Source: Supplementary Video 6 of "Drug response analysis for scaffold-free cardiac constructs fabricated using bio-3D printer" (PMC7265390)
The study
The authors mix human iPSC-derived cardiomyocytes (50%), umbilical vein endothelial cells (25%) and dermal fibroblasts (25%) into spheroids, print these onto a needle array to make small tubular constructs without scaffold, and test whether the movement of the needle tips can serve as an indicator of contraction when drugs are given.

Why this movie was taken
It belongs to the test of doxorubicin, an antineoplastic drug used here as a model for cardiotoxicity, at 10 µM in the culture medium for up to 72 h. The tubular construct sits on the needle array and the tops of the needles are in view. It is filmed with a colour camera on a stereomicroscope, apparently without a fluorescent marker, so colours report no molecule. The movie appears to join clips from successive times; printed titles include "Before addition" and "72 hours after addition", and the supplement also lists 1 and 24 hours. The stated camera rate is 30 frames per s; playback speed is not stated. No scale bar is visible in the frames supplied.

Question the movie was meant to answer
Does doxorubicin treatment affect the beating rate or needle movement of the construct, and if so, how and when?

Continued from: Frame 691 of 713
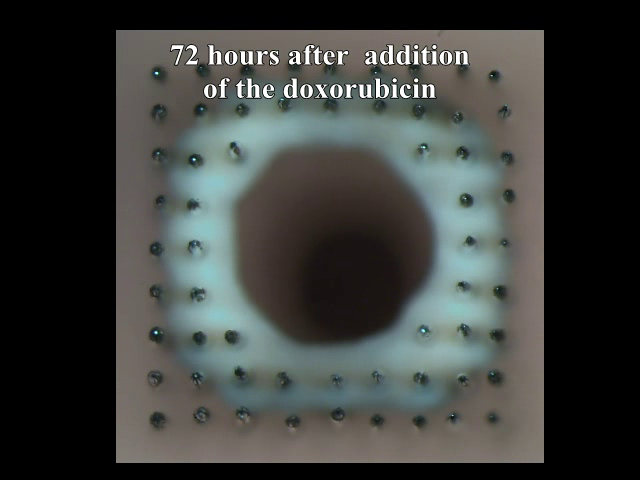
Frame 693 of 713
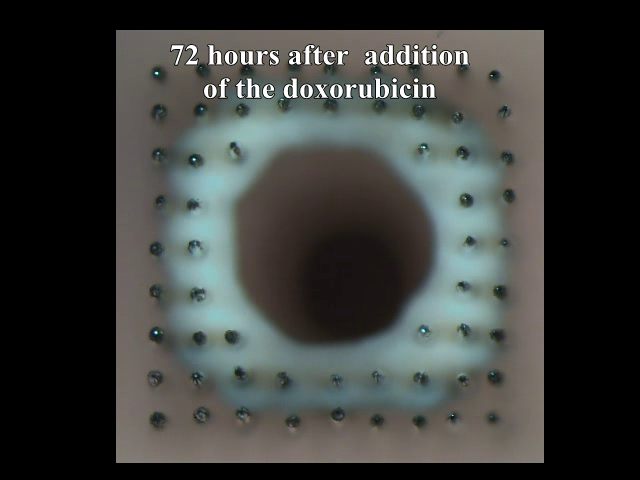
The construct stays at rest at 72 h in doxorubicin. The view dims slightly again, about 2 s after the last such dip, a spacing that could be mistaken for a heartbeat. Background and wall dim together, however, and the tips do not lean inward in the pattern of a beat, so this is lighting, not a contraction.

The cardiomyocytes are therefore not starting a twitch of the size that moved tips within two frames before the drug and at 1 h. Two frames, about 0.07 s, would also fit ordinary diastole and add almost nothing on rate. The quiet at 72 h now totals about 5.2 s, which still favours loss of measurable contraction, probably because mitochondrial and sarcomere injury leave too little force to bend the needles. Silent pacemaking or twitches below the detection limit remain open, and the tip positions alone cannot tell living, quiet cells from dead ones.

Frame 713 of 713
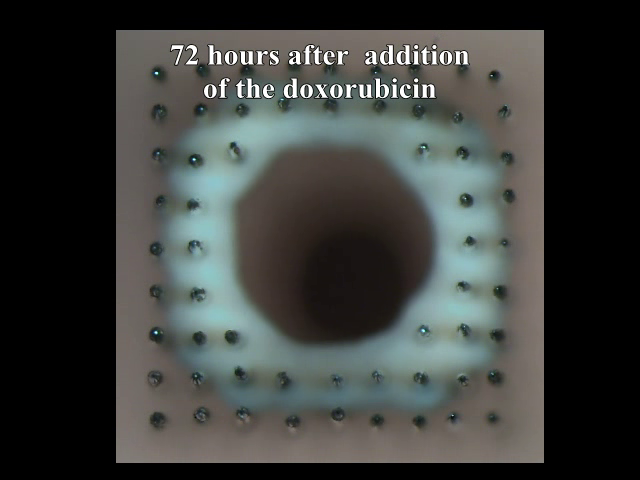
The construct stays at rest to the end of the movie, so no beat has been detected at 72 h in doxorubicin. For the last 0.7 s the tips in the wall and the lumen edge hold their places against the outermost needles, and the quiet now totals about 5.9 s, where the 24 h clip of the same length held four weak beats.

With full beats before the drug and at 1 h, and beats of about 15% of that size at 24 h, force is lost mostly between 1 and 24 h and falls below detection between 24 and 72 h. At 24 h, the rhythm had quickened rather than slowed, so force failed before pacemaking did. Accumulating mitochondrial, calcium-handling and sarcomere injury would probably explain this order, while the ring, perhaps held by fibroblasts and matrix, outlasts its force. The movie cannot show whether the cardiomyocytes at 72 h are dead, silent or firing too weakly. An untreated 72 h construct at a controlled temperature and a calcium dye would help separate drug effect from ageing and failed firing from failed force.

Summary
The construct is a ring of fused spheroids whose cardiomyocytes fire spontaneously and probably share excitation through gap junctions. Calcium-driven sarcomere shortening tightens the ring and bends the needles; relaxation lets needles and wall recoil. Clip frames are playback times; 1, 24 and 72 h are treatment times. Playback is very probably real time at 30 frames per s, since a companion construct paced at 1 Hz beats about every 30 frames.

Before doxorubicin, two beats began near frames 54 and 121, drawing in the lumen edge and tips in all four walls, with the most mobile tips moving nearly 4% of the needle spacing. At 1 h the clip opened during a recoil (181–190), and full-size beats began near 232 and 294. At 24 h four beats began near 396, 436, 478 and 518 with about 15% of the untreated movement, still in all four walls. At 72 h (537–713) no beat was detected in about 6 s. The ring stayed closed, but at 72 h its wall looked thicker and its lumen slightly narrower. Accumulated mitochondrial, calcium-handling and sarcomere injury probably explains the loss; the movie shows none of these directly.

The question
Yes, for needle movement: it was within about 5% of the first untreated beat at 1 h (frames 232–315), about 15% of it at 24 h (396–535), and below detection, about 2–3%, at 72 h (537–713). Loss therefore came mostly between 1 and 24 h and continued to 72 h, without recovery.

Beating rate changed too: about 27 per minute before the drug, 29 at 1 h, 44 at 24 h, and none detectable at 72 h. The first two rest on one or two intervals, and recording temperature is not shown: another construct in the study doubled its rate between 27 and 37 °C. The quickening is thus real in the movie but not securely due to the drug. A single construct without an untreated time control also leaves ageing open.

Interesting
First, force failed before rhythm. At 24 h the ring beat regularly and faster while movement fell about sevenfold, evenly around the wall. In other iPSC-cardiomyocyte work, doxorubicin also lowered beating amplitude while raising rate (PMC7956936). Fairly sure of the movement, less sure of why. Calcium and voltage imaging at fixed temperature, with pacing at one rate, would separate weak calcium release from failed sarcomeres.

Second, by 72 h the lumen was roughly 5–7% narrower and more angular, and the wall broader and paler, while needle spacing barely changed. Cell swelling, death or matrix remodelling could cause this. Fairly sure of the lumen change, unsure of its cause, because lighting and focus differ. Matched-focus imaging, histology for collagen and cleaved caspase-3, and an untreated control would test it.

Third, in the full beats the corner tips moved most and several mid-wall tips little, though the lumen edge drew in all around. Tension along two adjoining walls may add up at corners, so a readout from a single needle could under- or overstate force. Moderately sure of the pattern, tentative on its cause. Tracking all tips together with the lumen edge on needles of known stiffness would test it.

